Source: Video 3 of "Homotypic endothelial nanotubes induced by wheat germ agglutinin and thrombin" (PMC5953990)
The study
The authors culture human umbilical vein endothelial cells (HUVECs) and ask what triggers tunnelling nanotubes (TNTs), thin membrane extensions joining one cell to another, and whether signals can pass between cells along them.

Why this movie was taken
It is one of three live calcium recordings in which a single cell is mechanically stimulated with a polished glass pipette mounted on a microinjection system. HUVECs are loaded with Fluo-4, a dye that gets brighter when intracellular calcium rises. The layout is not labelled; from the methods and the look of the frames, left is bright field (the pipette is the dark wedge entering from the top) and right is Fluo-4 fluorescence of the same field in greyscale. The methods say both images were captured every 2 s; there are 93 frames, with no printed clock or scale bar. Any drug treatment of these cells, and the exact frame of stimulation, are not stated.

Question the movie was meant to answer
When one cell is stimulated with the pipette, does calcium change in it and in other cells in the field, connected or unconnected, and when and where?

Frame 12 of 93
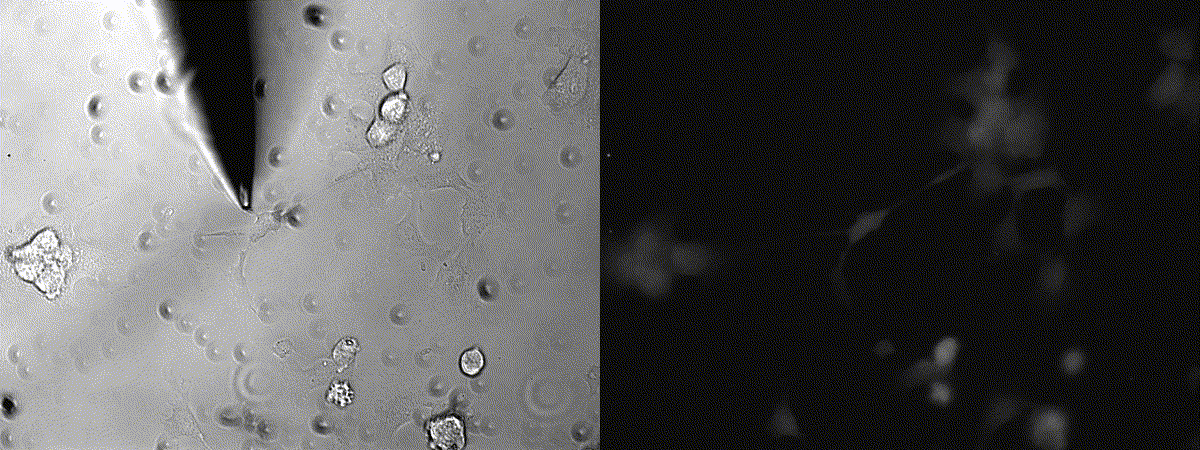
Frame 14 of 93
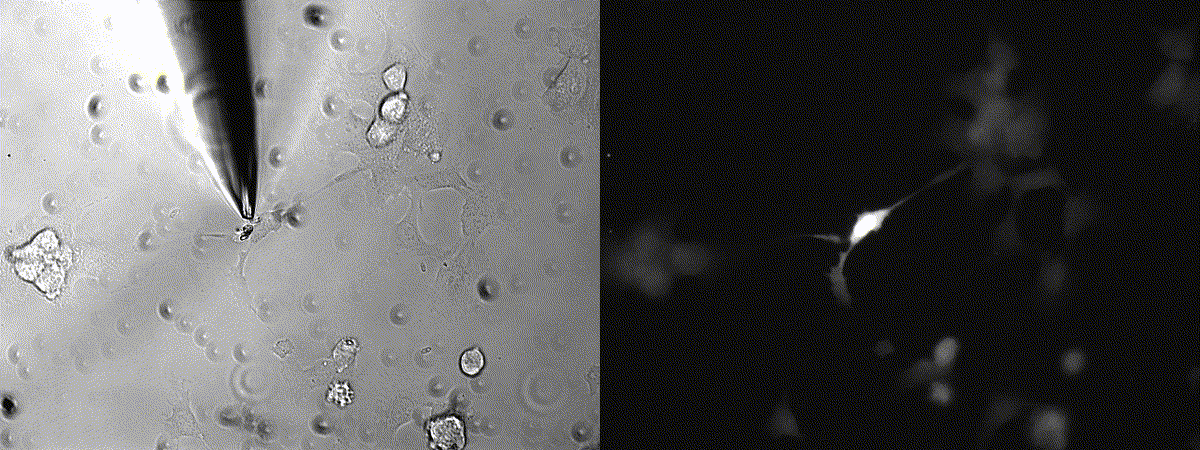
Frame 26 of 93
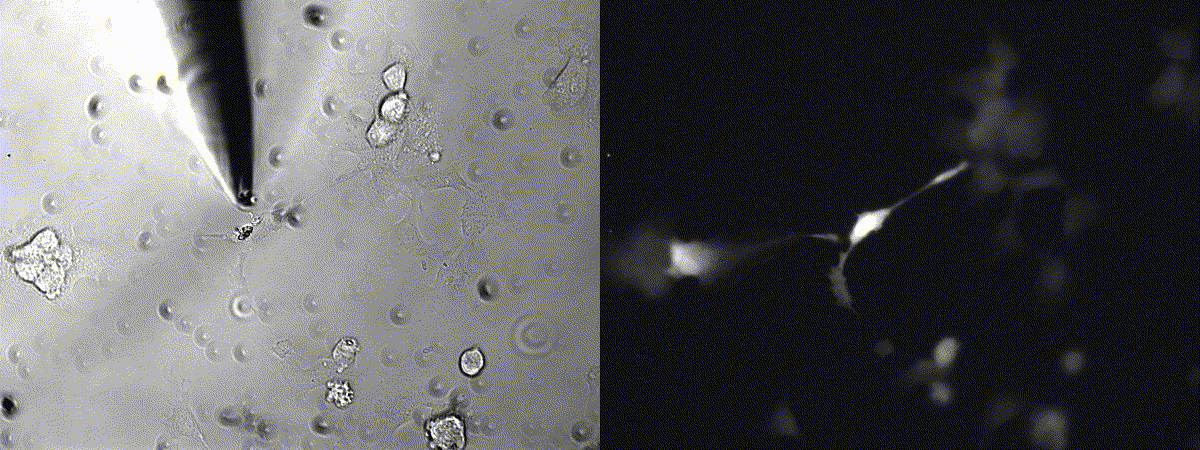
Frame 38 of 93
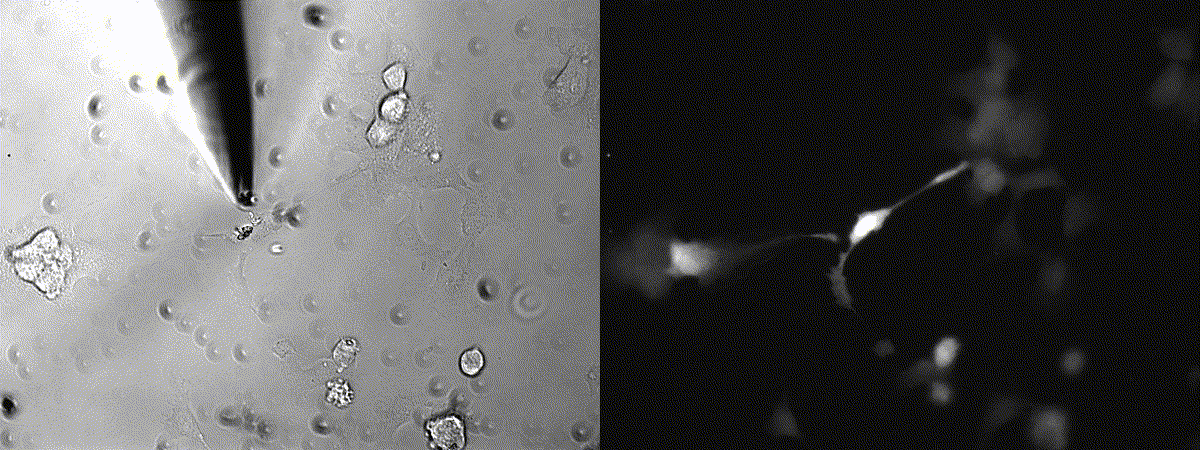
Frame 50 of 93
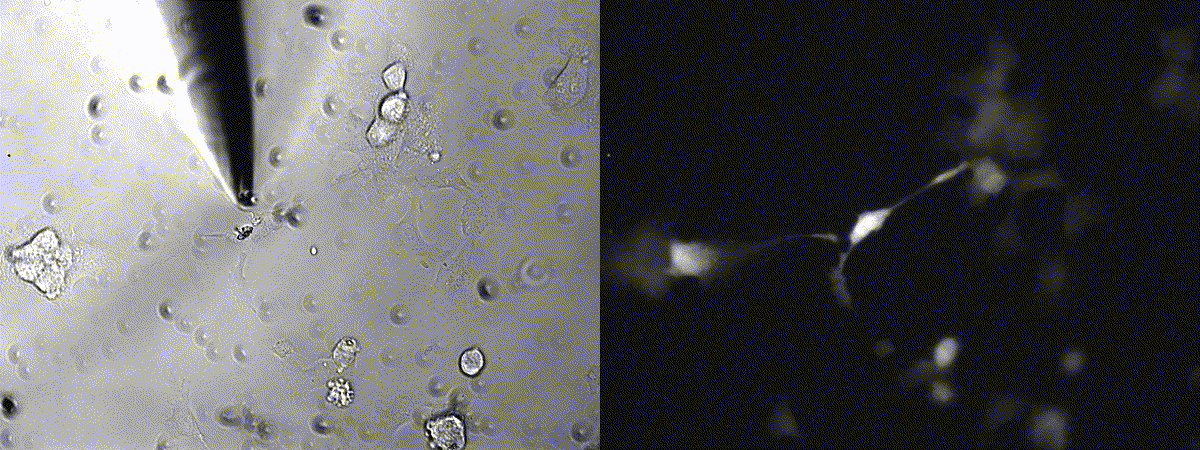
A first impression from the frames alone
Two process-end cells start almost together but respond with very different kinetics: a jump on the left, a slow accelerating ramp on the right. Seen: the left cell's body jumps by about frame 20. The right cell starts around frames 20 to 22, only creeps up to about frame 26, then accelerates and levels off around frames 46 to 48. The long process's tip is already bright by frames 16 to 17, so arrival of calcium at the tip is not the slow step. Relative rises are similar, so the right cell is not simply a weak responder. Known: IP3 receptors are co-activated by IP3 and calcium, so a small leak of messenger can accelerate once a threshold is approached. Inference: one contact may be a high-resistance junction (few channels, narrow neck, or very local ATP), whereas the left thread may be part of the responder or was poked directly. If so, kinetics could reveal the type of connection.

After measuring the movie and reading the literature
Slow calcium ramp is common in receiving cells
After a needle damages one cell, the left cell lights up abruptly, probably because the needle also struck its own arm, while the right cell brightens slowly and faster and faster, as do the two receiving cells measured in the paper's other two movies.

What cannot be tested here comes first: the movies contain no blockers, no ATP-removing enzyme and no membrane labels, so the route into any cell is open. What can be measured is timing and shape, in one left cell and one right cell after one poke.

At frame 13 the pipette does not land cleanly on one cell. The lesion centres where the target's left end meets a thread running to the left cluster, and bright field changes along the thread's end in that frame. Thread and target brighten together, and a calcium front then runs along the thread, half-rising at frames 13.1, 14.9, 17.0, 18.6 and 19.7 towards the body. Later the thread holds its signal as the left body does (0.88-0.98 and 0.87), while three target regions keep about half. The left cell was therefore probably struck on its own process, about 0.7. Against this, the resting thread is too dim to show whether it was joined to the target before.

The right cell behaves as described. The target's process is bright to its tip region by frame 16.5, but the cell facing it reaches half its rise near frame 36.5. After correcting a lamp dip at frame 20, its slope grows about fivefold before the plateau, and the acceleration survives changes of display gamma. The rise is nearly uniform over the cell, so no entry point is visible.

Kinetics do not identify a high-resistance contact. Accelerating rises occur in 3 of 3 cells facing a process or thread, one per movie, including the authors' nanotube example. Self-amplifying release would explain this, but that is inference, and their growth rates differ fourfold.

Two measurements go against a simple story. Two low cells respond without such acceleration: one decelerates, one is nearly linear, so 3 of 5 late responders accelerate. This weakens the view that the right cell and low cells share one released signal, although the round one starts at the same time and distance. A fine line may link the low cells to the target, and other cells at that distance barely respond, so they settle nothing.

The authors attribute unconnected responses in this movie to cell damage; Figure 7 shows only Video 1 stills, and the supplement's figures could not be displayed. The nearest known work separates fast junctional from slow ATP phases in astrocytes. HUVEC chains hand calcium on in about 1.8 s, much faster than here. New is only the shape measurement in three receivers.

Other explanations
1. First reader's reading, open link left and high-resistance junction right (about 0.15). For: the tip is bright about 20 frames before the right cell's half-rise; tip and cell overlap in bright field. Against: lesion at the left thread; 2 of 2 thread-connected receivers in V1 and V2 have the same shape; no entry front.
2. ATP or another damage signal drives the right cell (about 0.4). For: the authors exempt this movie for 'cell damage'; the right cell (156 px) and round low cell (152 px) start at about f20-21. Against: the two have opposite shapes (2.7 against 0.37); two other cells at 152-157 px rise no more than about 8% by f46; a fine line may link the low cells to the target, so they are not clean unconnected controls.
3. Shape separates contact (accelerating, 3 of 3) from released signal (not accelerating, 2 of 2). Fits the counts but contact is unproven in all five; about 0.15.
4. Dye moving from target to right cell (about 0.05). For: target fades as the right cell brightens. Against: acceleration, plateau, later decline.
5. Lamp, display or blur artefact (under 0.03): survives correction, null cells within 0.98-1.02 and gamma changes.
6. Dye loading or thickness. Resting brightness is similar (22.0 and 17.6), so loading is unlikely; thickness and store content are untested.

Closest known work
Nearest: PMC5640625 (opened, passages). Astrocytes after a mechanical poke show a fast proximal gap-junction phase and a slow distal ATP phase, separated with blockers. Same: fast and slow responses assigned to routes. Differs: populations graded by distance.
PMC3531288 (opened, passages): HUVEC chains, threshold calcium release with gap-junction diffusion, about 1.8 s per cell, fewer junctions assumed at vertex contacts. Same: threshold and contact-type idea in HUVECs. Differs: fast hand-off. That counts against slow hand-off being general in HUVECs.
PMC3310865 (opened, passages): ARPE-19 TNT pair, receiver delayed 13.5 s, Cx43 at one end of 44% of TNTs. Differs: no sorting by rise shape in the passages read.
PMC13738708 (opened; only an abstract-length record): endothelial laser injury, carbenoxolone-sensitive first ring, ATP beyond it. Differs: monolayer.
PMC3469499 (opened, passages): Cx43-linked TNT depolarisation opening calcium channels. Different cells.
PMC5953990 (source, opened): delayed receiver, no kinetics.
Left as new: the shape measurement itself, three accelerating receivers with different growth rates.

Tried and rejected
Raw onsets at f20-22 rejected as precise because of the f20 lamp dip. Entry front across the right cell: none at 2 s. Linear or saturating leak for the right cell: sigmoid preferred. Round low cell as an unconnected twin of the right cell: same distance and start, opposite shape, possible fine link. A pre-poke break between thread and target: not visible at resting brightness; a valley appears from f13. V2 slope ratio depends on the window (5.2-26), but is above 1 in each; V1 4.5-5.4, right cell 2.5-2.9. Unlinked cells in V2 (top, lower left) reach about 1.25-1.3x with drift, and V1 unlinked cells about 1.2x late; the V1 ones were used as normalisers in a check, and without them the V1 log fit is unchanged (0.994 against 0.991). No speeds in micrometres: no scale bar in this movie.

